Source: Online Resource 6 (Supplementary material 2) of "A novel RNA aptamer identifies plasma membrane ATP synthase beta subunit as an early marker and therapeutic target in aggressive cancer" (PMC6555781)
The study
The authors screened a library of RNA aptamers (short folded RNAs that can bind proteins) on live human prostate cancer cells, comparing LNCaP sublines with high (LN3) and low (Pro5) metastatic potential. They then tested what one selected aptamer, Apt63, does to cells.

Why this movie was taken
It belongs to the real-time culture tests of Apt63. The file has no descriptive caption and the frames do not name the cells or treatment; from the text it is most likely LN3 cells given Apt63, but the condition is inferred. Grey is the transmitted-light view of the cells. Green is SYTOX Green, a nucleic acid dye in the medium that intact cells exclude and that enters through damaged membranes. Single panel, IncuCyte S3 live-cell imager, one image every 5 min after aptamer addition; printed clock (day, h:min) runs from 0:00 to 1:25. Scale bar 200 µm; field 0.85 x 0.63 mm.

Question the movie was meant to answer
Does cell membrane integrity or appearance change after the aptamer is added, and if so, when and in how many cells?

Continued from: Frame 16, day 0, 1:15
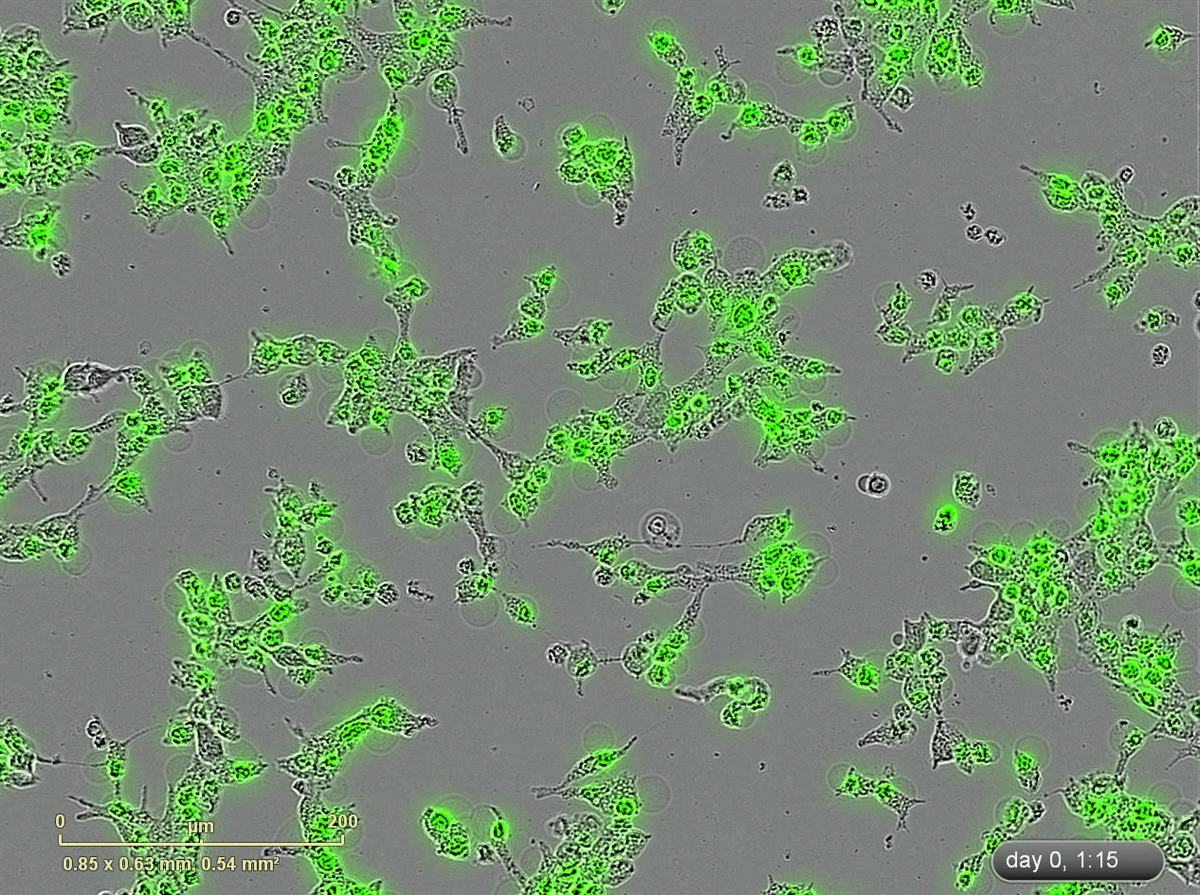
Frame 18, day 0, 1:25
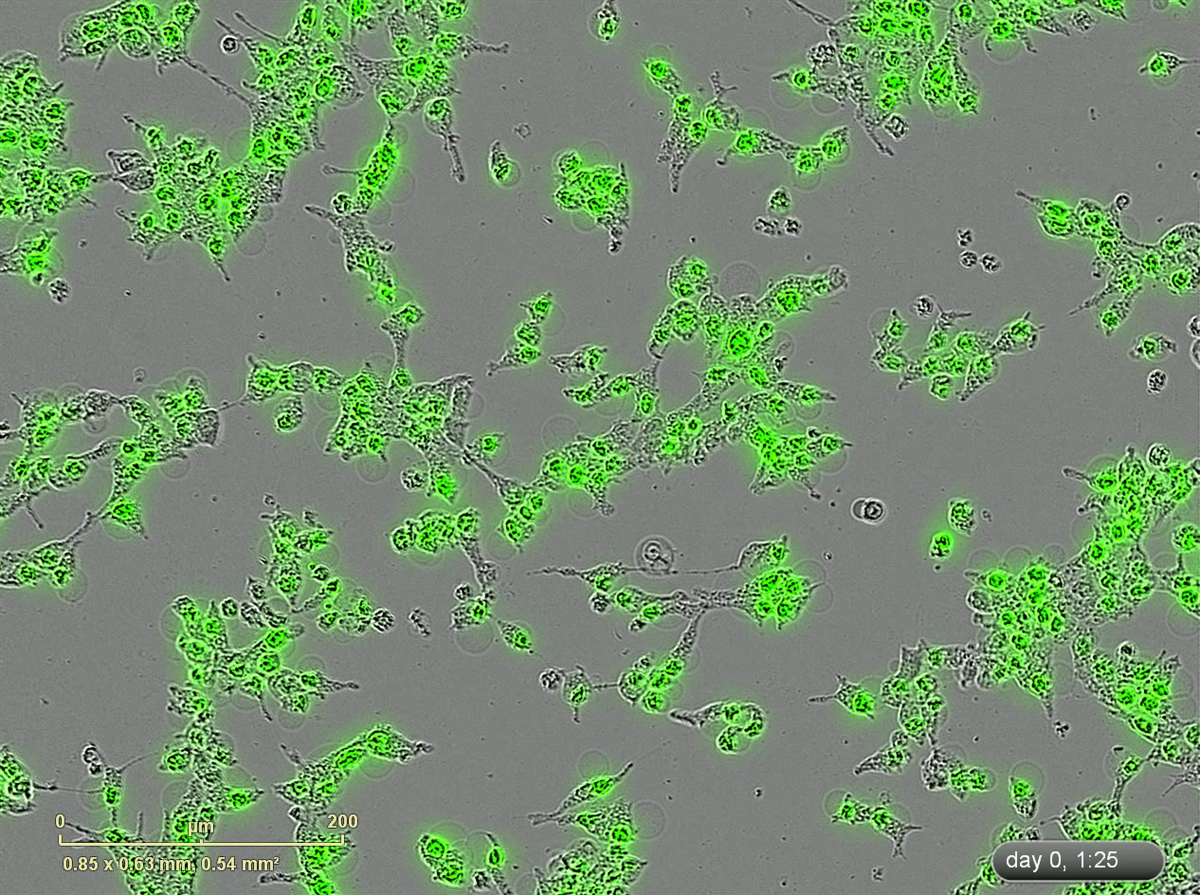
New dye entry has dropped sharply since 1:15 because almost no intact attached cells are left, and the remaining smooth ones are now failing; loss of membrane integrity is nearly complete among attached cells within 85 min. In the left-hand cords, one holdout is contracted but still smooth at 1:20 and granular by 1:25; another, at the edge of the upper-left island, coarsens and blebs over the same five minutes. Smooth cells at the right-hand island's edge turn granular slightly earlier, by 1:20. Several of these carry little dye yet, so cytoplasmic disorganisation again seems to come just before or with leakage. The teardrop-shaped cell beneath that island, granular since 1:15, now stains more strongly over its nucleus, as expected if dye keeps entering and binding DNA.

A few attached cells, such as a broad one at the end of a left-hand cord, still show no clear dye, and neither does the free rounded pair or the ballooned cell in the lower centre. Leaked cells keep their nuclei and most of their footprints, which supports rapid lytic death. Without an untreated comparison here, the movie alone cannot assign it to Apt63 or identify the pathway.

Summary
These attached cells, probably LN3, hold their shape through adhesions, a tensioned cytoskeleton and an intact plasma membrane that regulates volume and excludes SYTOX Green. At 0:00 nearly all spread cells were intact, and the few SYTOX-positive bodies were probably earlier deaths. The first attached cell blebbed and stained by 0:05; by 0:15 some twenty had leaked and more had blebbed. The stained population then roughly doubled by 0:25, fastest between 0:15 and 0:20, and staining stayed patchy at 0:40, when about half of the cells stained at the end were positive. Many cells swelled or turned granular before dye entered and concentrated over the nucleus; others stained without an earlier bleb. From about 0:40 previously spared cords retracted, some before leaking. Most attached cells were positive by 1:10, and the remaining smooth ones were turning granular by 1:25. Leaky cells mostly kept nuclei and much of their footprint without breaking up. That favours lytic death with failing volume control over classical apoptosis, although the molecular pathway is not shown.

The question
Yes: both integrity and appearance change, beginning by 0:05 and involving nearly all attached cells by 1:25. The 0:00 frame gives the intact baseline, 0:25 and 0:40 show patchy recruitment, and 1:10 and 1:25 show near-complete loss. Recruitment continues steadily until about 1:15, then drops as intact cells run out. In the cells followed closely, visible change comes up to about 20 min before clear staining, often 5–15 min, but cells start at very different times. Overlapping cells and out-of-focus halos prevent an exact count. The movie answers timing and extent clearly, but cause only partly: it has no untreated or control-RNA panel, and the treatment itself is inferred. Any SYTOX bound to free aptamer is unlikely to explain nuclear staining and collapsing cells.

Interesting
1. Large, clear blebs, such as those beside the lower-central cluster, persist from 0:25 to 1:25 beside stained cells. Bleb membrane may reseal or separate from the leaky body. Persistence is clear; sealing is a guess. Membrane dye, dextrans of several sizes and photobleaching across the bleb neck would test it.

2. A free rounded pair and a ballooned cell in the lower centre still exclude dye at 1:25, yet another free rounded cell near the pair stains from about 1:10. Survivors may lack an aptamer target, or differ in adhesion or cell-cycle state. Confidence is low with so few cells. Labelled aptamer, a cell-cycle reporter and suspended versus attached cultures would help.

3. Some touching cells fail together, but the arcade cell's neighbours lagged by 20–30 min. Stained sites within about 20 µm begin closer in time than chance (roughly 16–18 min apart, against 24–25 min), though some may be parts of one cell; beyond that distance there is little or no clustering. Injury signals could pass to immediate neighbours, or neighbours could share sensitivity. Confidence in short-range clustering is moderate at best, in spread low. Nuclear segmentation, calcium imaging, local aptamer delivery and blocking ATP or gap-junction signalling could separate them.

